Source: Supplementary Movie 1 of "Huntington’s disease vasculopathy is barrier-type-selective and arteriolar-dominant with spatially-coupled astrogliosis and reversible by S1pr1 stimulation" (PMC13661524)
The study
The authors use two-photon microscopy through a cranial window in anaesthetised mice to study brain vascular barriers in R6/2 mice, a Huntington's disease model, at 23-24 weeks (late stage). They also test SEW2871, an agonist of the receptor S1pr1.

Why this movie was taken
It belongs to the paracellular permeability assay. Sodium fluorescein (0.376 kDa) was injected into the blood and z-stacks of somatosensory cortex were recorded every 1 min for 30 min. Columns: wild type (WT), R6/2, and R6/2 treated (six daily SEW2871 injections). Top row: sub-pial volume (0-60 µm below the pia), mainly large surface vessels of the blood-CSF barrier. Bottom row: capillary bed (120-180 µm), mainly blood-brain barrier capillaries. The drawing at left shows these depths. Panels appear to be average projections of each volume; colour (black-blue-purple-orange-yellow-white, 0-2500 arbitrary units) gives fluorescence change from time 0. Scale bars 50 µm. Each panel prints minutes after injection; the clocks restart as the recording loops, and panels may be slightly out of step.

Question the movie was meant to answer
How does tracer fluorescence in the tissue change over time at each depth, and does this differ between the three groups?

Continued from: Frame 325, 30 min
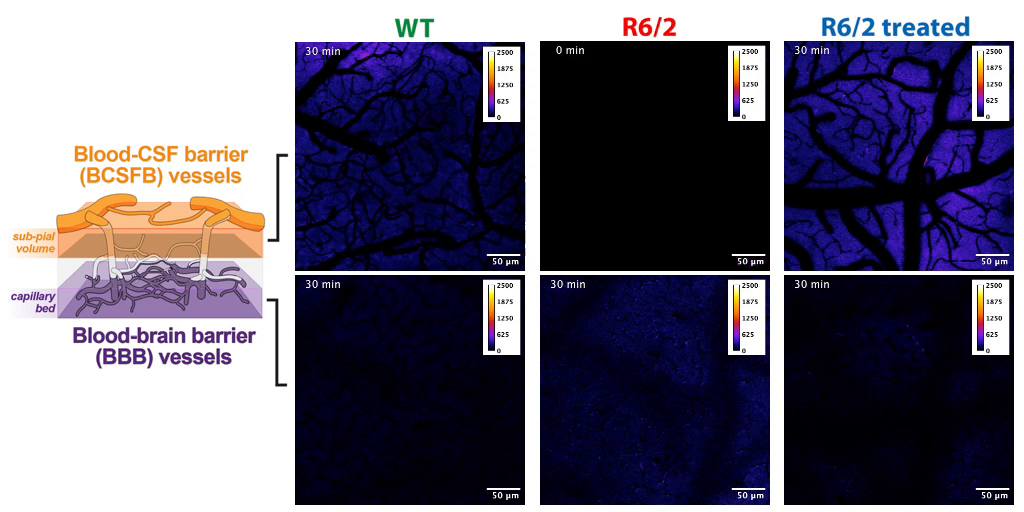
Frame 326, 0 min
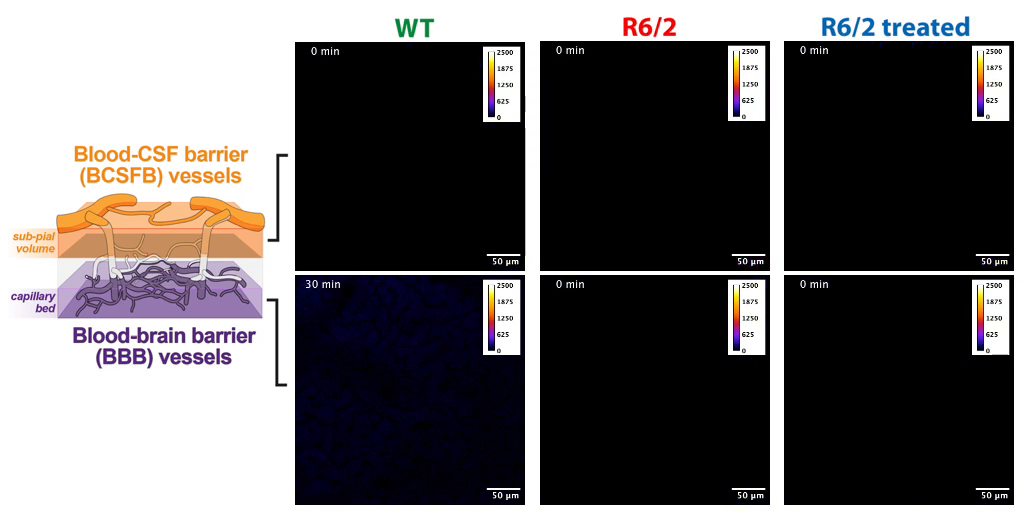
No tracer leaves the tissue here: five of the six recordings have looped to 0 min, where change from baseline is zero by definition. The last 30 min maps remain the valid endpoint. In those, treated sub-pial tissue gains roughly 170-320 units across the field, most on one side of the large vessels, whereas most WT tissue gains about 100-150 and only a patch beside one surface vessel reaches about 350. Broad treated entry is thus about twice WT, yet no higher than the leakiest WT spot. S1pr1 agonism may leave a modest residual leak, although one field per group cannot settle it.

The WT capillary bed, still at 30 min, shows no gain above its early level, only faint texture broken by fine dark threads, probably capillaries whose plasma dye has fallen. It therefore gives no evidence of capillary leak, and it is the proper control for the small late haze in deep R6/2 cortex.

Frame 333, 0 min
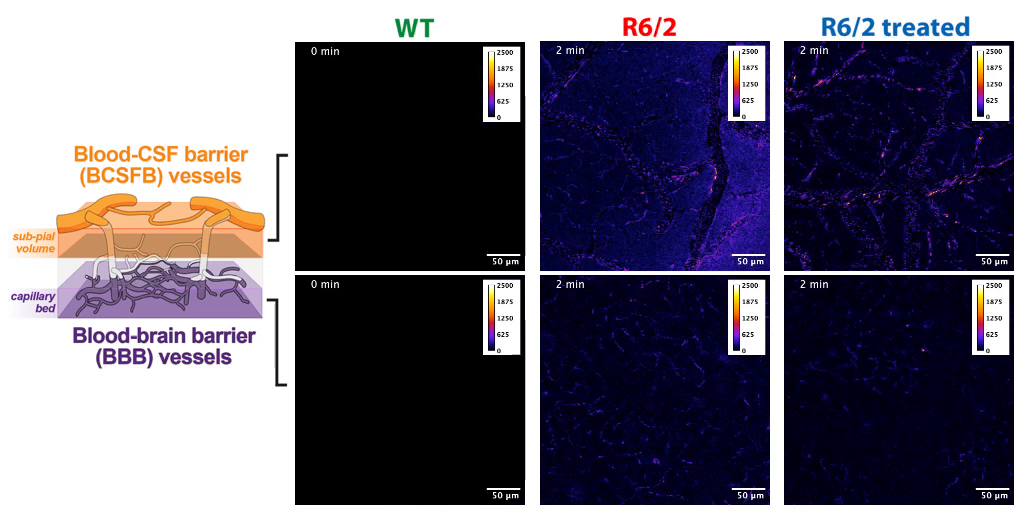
R6/2 sub-pial vessels leak fastest at the start, when plasma dye is probably highest. This is the same first two minutes replayed, not a new episode. Tissue on the leakier side of the large vessel gains roughly 200-300 units by 2 min, or about 100-150 per minute, against only about 30-45 per minute between 12 and 19 min in the earlier pass. That slowing fits a falling blood-to-tissue gradient across a persistently open barrier, without any need for junctions to reseal.

At the same clock time, treated tissue stays near zero between speckled vessels, probably because passing blood cells make lumen signal fluctuate. Deep capillaries show only short segments, and WT still reads 0 min.

About half the R6/2 vessel lumen still shows positive speckle at 2 min, as expected if plasma dye is fluctuating around its starting level. The scale stops at zero, so a single dark lumen cannot by itself distinguish falling dye from unchanged or saturated signal.

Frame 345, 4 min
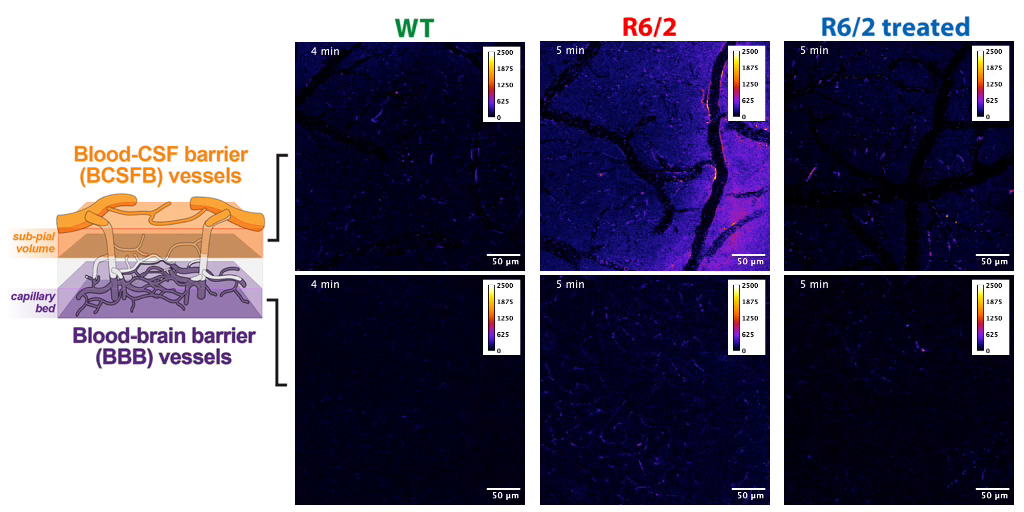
Plasma tracer is probably falling in R6/2 sub-pial vessels while leak continues. This is the same 2-5 min stretch replayed, not a new response. The branches across from the leakier side turn from speckled at 2 min to nearly continuous dark silhouettes by 4-5 min, with positive speckle shrinking from about half the lumen to about an eighth. An unchanged average with fluctuating signal should keep producing positive speckles, so their loss suggests a real drop. The large vessel darkens similarly by 4 min.

Tissue on the leakier side rises to roughly 450-550 units by 5 min, about 75-95 per minute, already slower than the opening gain. At the matched 4 min reading, even the less loaded R6/2 side, at about 75-110 units, exceeds WT at about 30, while treated tissue does not, which fits early protection by S1pr1 agonism.

Rims flank the large vessel abruptly at 5 min, suiting brief dilation or movement. Deep R6/2 cortex still shows mainly capillary segments.

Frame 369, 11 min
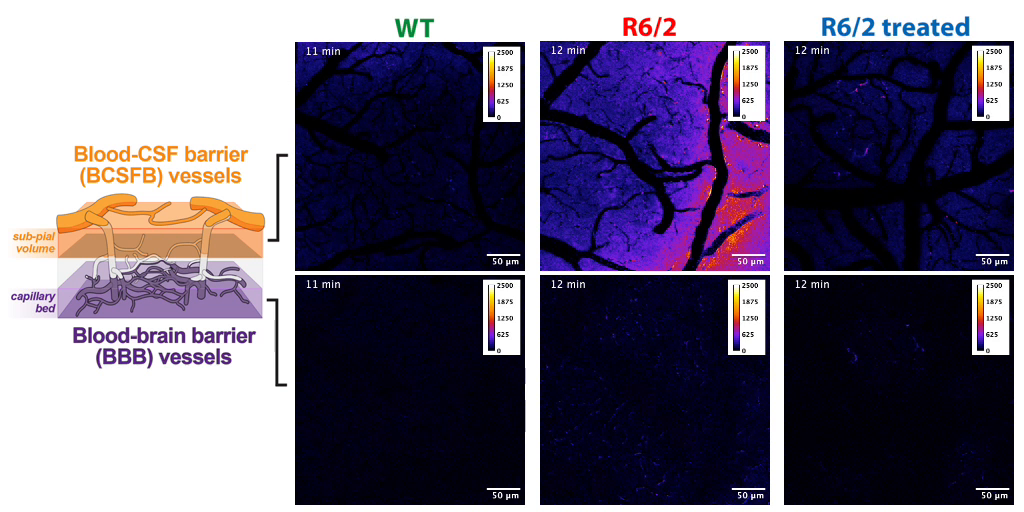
R6/2 sub-pial vessels keep leaking, but each minute adds less tracer. This is the earlier 5-12 min stretch replayed. Tissue among the small branches climbs from roughly 450-550 to 700-950 units, about 40-55 per minute. That sits between the 75-95 just before and the 30-45 that follows, so entry slows smoothly, as expected for an open barrier fed by falling plasma dye, though outward diffusion also contributes.

On the leakier side, gain peaks about 25-40 µm from the large vessel, in tissue flanking its lower small branch; on the other side it is highest against the large vessel's wall and falls outward. Both the small branch and the large vessel could therefore be sources, as could vessels outside this volume. Fine vessels emerge as dark threads without bright halos, so diffusion has probably blurred any single leak site.

Treated tissue gains only a faint haze, slightly above WT. Its short vessel segments near 11-12 min leave no surrounding haze, which suits flow or movement. Deep R6/2 segments fade, consistent with plasma clearance.

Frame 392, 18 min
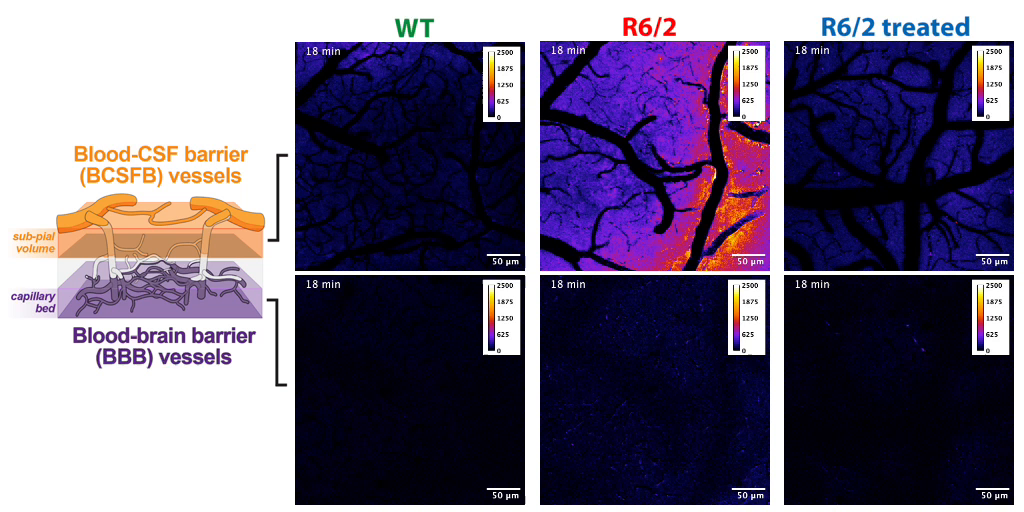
R6/2 sub-pial tissue is still gaining tracer, but more slowly; this is the 12-18 min stretch replayed. Between the small branches beside the large vessel, tissue rises by about a fifth to a quarter, to roughly 900-1,200 units, while tissue far across the vessel gains about two-thirds, from about 170-230 to 290-380. The gradient therefore persists but flattens in proportion, as diffusion from the leakier side predicts; weaker leak across the whole field could contribute. The small far patch stays about 10% above its surroundings, which fits a minor local source.

The large vessel's lower rims peak near 12-14 min and are weaker by 16, again favouring movement, although the focus at the branch bend returns.

In treated tissue, the superficial capillary segments fade, but a deep pair of segments, present in place since the early minutes, persists to 18 min. Without surrounding haze, these probably mark altered flow or retained tracer within a capillary, not leak. WT and treated sub-pial tissue gain only faintly.

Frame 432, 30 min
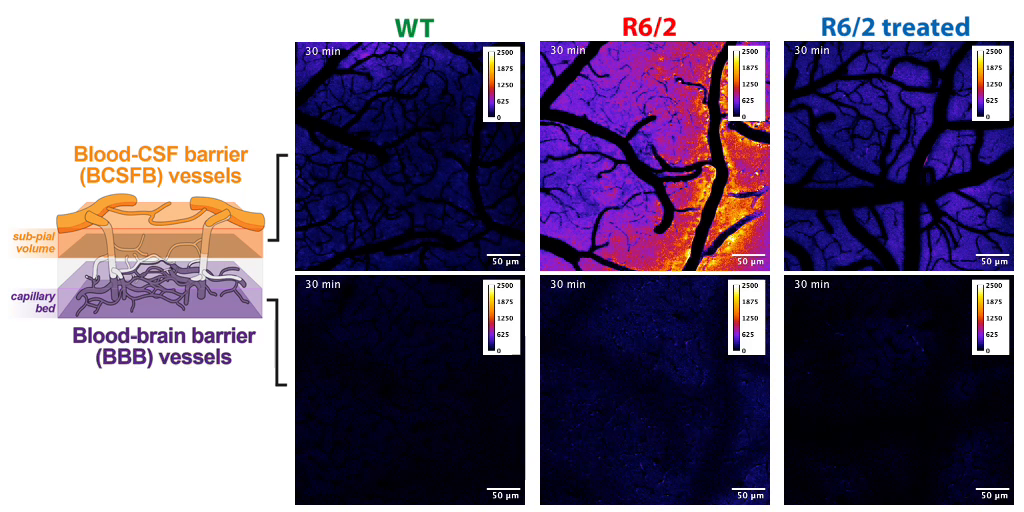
R6/2 sub-pial vessels keep feeding tracer into tissue, and the gain now shifts outward from the most loaded area. This is the 18-30 min stretch replayed. Tissue between the small branches adds only about 12-15 units per minute, whereas the band across the large vessel rises about 30 per minute and widens into neighbouring tissue, matching the leakier side beside the wall by 30 min. The gradient broadens further, as diffusion from the leakier side predicts, though local leak at the large vessel could add to it. Far tissue still gains about 11 per minute, reaching roughly 420-510 units, so slow leak across the field remains plausible.

The deep segment pair in the treated mouse dims unevenly but remains faintly visible at 30 min, with only the same faint haze as the tissue around it, which supports tracer held inside a capillary. R6/2 deep segments also fade into faint, vessel-shadowed haze. WT and treated sub-pial tissue gain slowly, treated more broadly, and both stay far below R6/2, consistent with substantial but incomplete junction protection.

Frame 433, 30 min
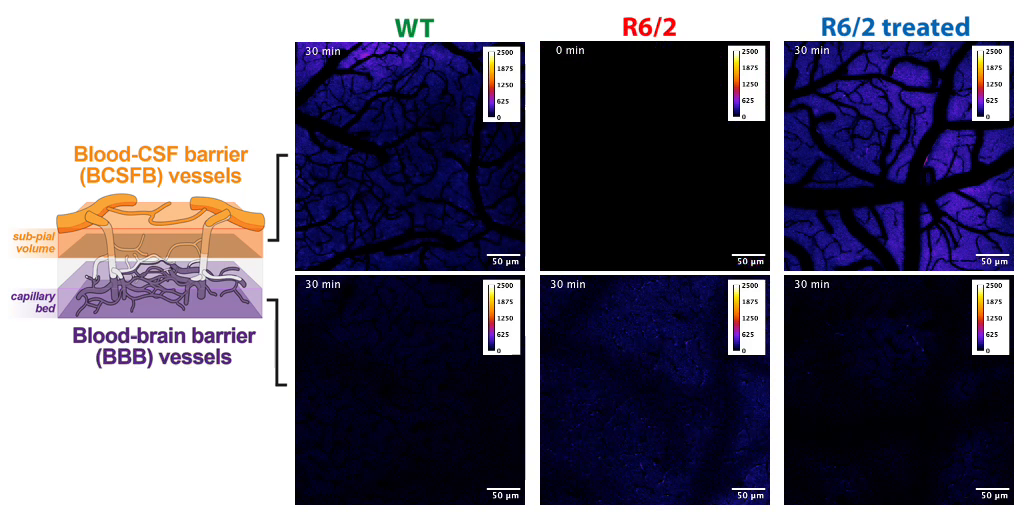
No tracer leaves R6/2 tissue here: its sub-pial recording has looped to 0 min, where change from baseline is zero by definition. The preceding 30 min map is the valid endpoint, with roughly 1,100-1,400 units on average on the leakier side of the large vessel, speckles to about 1,900, and about 420-510 in the far tissue.

In that map, bright rims and foci still line parts of the large vessel, including its bend at a branch and its lower wall. Not all rims are therefore brief movement; some wall signal may be perivascular or wall-retained tracer, though lasting displacement could look similar. The small branches on the leakier side read slightly positive, probably because loaded tissue above or below them enters the averaged projection.

WT and treated sub-pial tissue and deep R6/2 cortex stay unchanged while their clocks hold at 30 min, so the hold gives no evidence of new leak, and treated tissue ends well below untreated R6/2.

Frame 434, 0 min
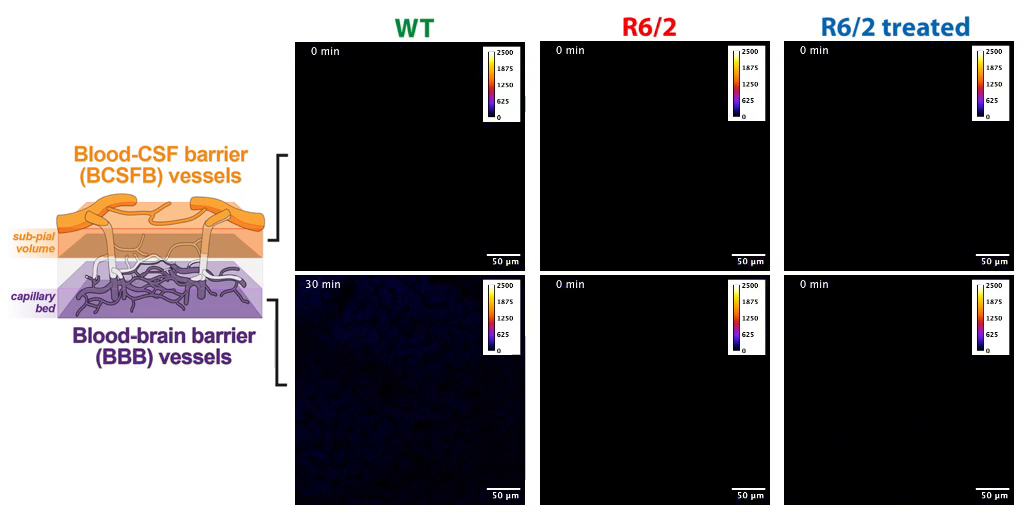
No tracer leaves the tissue here: all panels except the WT capillary bed have looped to 0 min, where change from baseline is zero by definition, so the 30 min maps remain the valid endpoint.

In the treated mouse's last map, tracer forms a smooth haze, roughly 170-320 units, higher on one side of the large branching vessels. Fine vessels cross it as sharp dark threads without halos, so diffusion has probably blurred slow, distributed entry. Only a tiny focus at a large vessel's wall, near a branch, stands out, and it could be a local leak, wall-retained tracer or movement. The WT-treated difference, about 130 against 230 units at the median, need not be residual leak: dye dose, window clarity or uneven detection could also produce a gap this small, but would less easily explain the R6/2 gain of about 690.

The WT capillary bed, held at 30 min, stays at about the same faint level it had in the first minutes, so it gives no evidence of late capillary leak.

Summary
Endothelial junctions normally keep small polar solutes in plasma; loosened junctions would let sodium fluorescein into tissue. In R6/2 cortex, claudin-5 is known to fall from early disease [PMC5259798]. The movie replays the same 30 min recordings, so its resets to zero are not clearance.

In R6/2 sub-pial cortex, haze appears by 2 min (roughly 200-300 units on the leakier side of a large vessel), reaches 450-550 by 5 min and 900-1,250 by 19 min, and averages 1,100-1,400 at 30 min. Gain slows from about 100-150 units per minute to 30-45, then 12-15 after 19 min, as expected when plasma tracer falls across a persistently open barrier. Loading broadens outward: the tissue against the vessel's other wall catches up by 30 min, and far tissue reaches about 420-510. Vessels become dark silhouettes as the tissue gains, so the rise is not simply more dye in blood.

WT and treated sub-pial tissue gain only faint haze, with medians of about 130 and 230 units at 30 min against 690 in R6/2. Capillary beds show transient segments, mainly in R6/2. Only R6/2 develops a distinct late deep haze, about 75 units where no vessel shadows it; treated cortex shows traces and WT none. Lower leak after SEW2871 fits junction protection, and this drug normalised fluorescein leak in apoM-deficient mice [PMC6877292], but the movie does not show junctions.

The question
The movie answers this partly. Sub-pial tissue fluorescence rises strongly in R6/2 but little in WT or treated tissue. The difference is visible at 2 min and clear at 4-5 min (medians about 140 against 30 and 30 at 4 min), and it lasts to 30 min. Treated tissue ends above most WT tissue but not above WT's leakiest patch, about 350 units, so protection looks substantial but perhaps incomplete.

In the capillary bed, no group gains much. R6/2 has more bright segments at 2-5 min and more late haze than the others, but shadows from overlying vessels, diffusion from above and scattered light prevent a firm conclusion about capillary leak. One field per group, uncertain dye loading and tracer hidden in the baseline limit inference about group differences or mechanism.

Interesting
First, R6/2 leak is uneven: tissue on one side of a large vessel loads first and most, peaking beside a small branch 25-40 µm away, and tracer falls off with distance on the other side for the full 30 min. Particular vessels, perhaps venules, may fail first, or tracer may enter from leptomeninges outside the volume. The pattern is certain, its source is not. Identifying arterioles and venules, imaging upward to the pia and staining claudin-5 in the same field would test this.

Second, heavily loaded R6/2 sub-pial tissue lies above cortex that gains more than tenfold less signal, although this small tracer should diffuse down within minutes. Superficial retention, clearance or poor deep detection could explain it. I am moderately confident in the mismatch. Continuous depth profiles, calibrated by local dye injection, and sectioned tissue would help.

Third, R6/2 deep capillary segments brighten early and fade without halos, whereas treated cortex shows fewer and WT almost none. Altered flow or slower plasma clearance is possible; confidence is low. Line scans of blood-cell speed and a large co-injected dextran could distinguish these from leak.

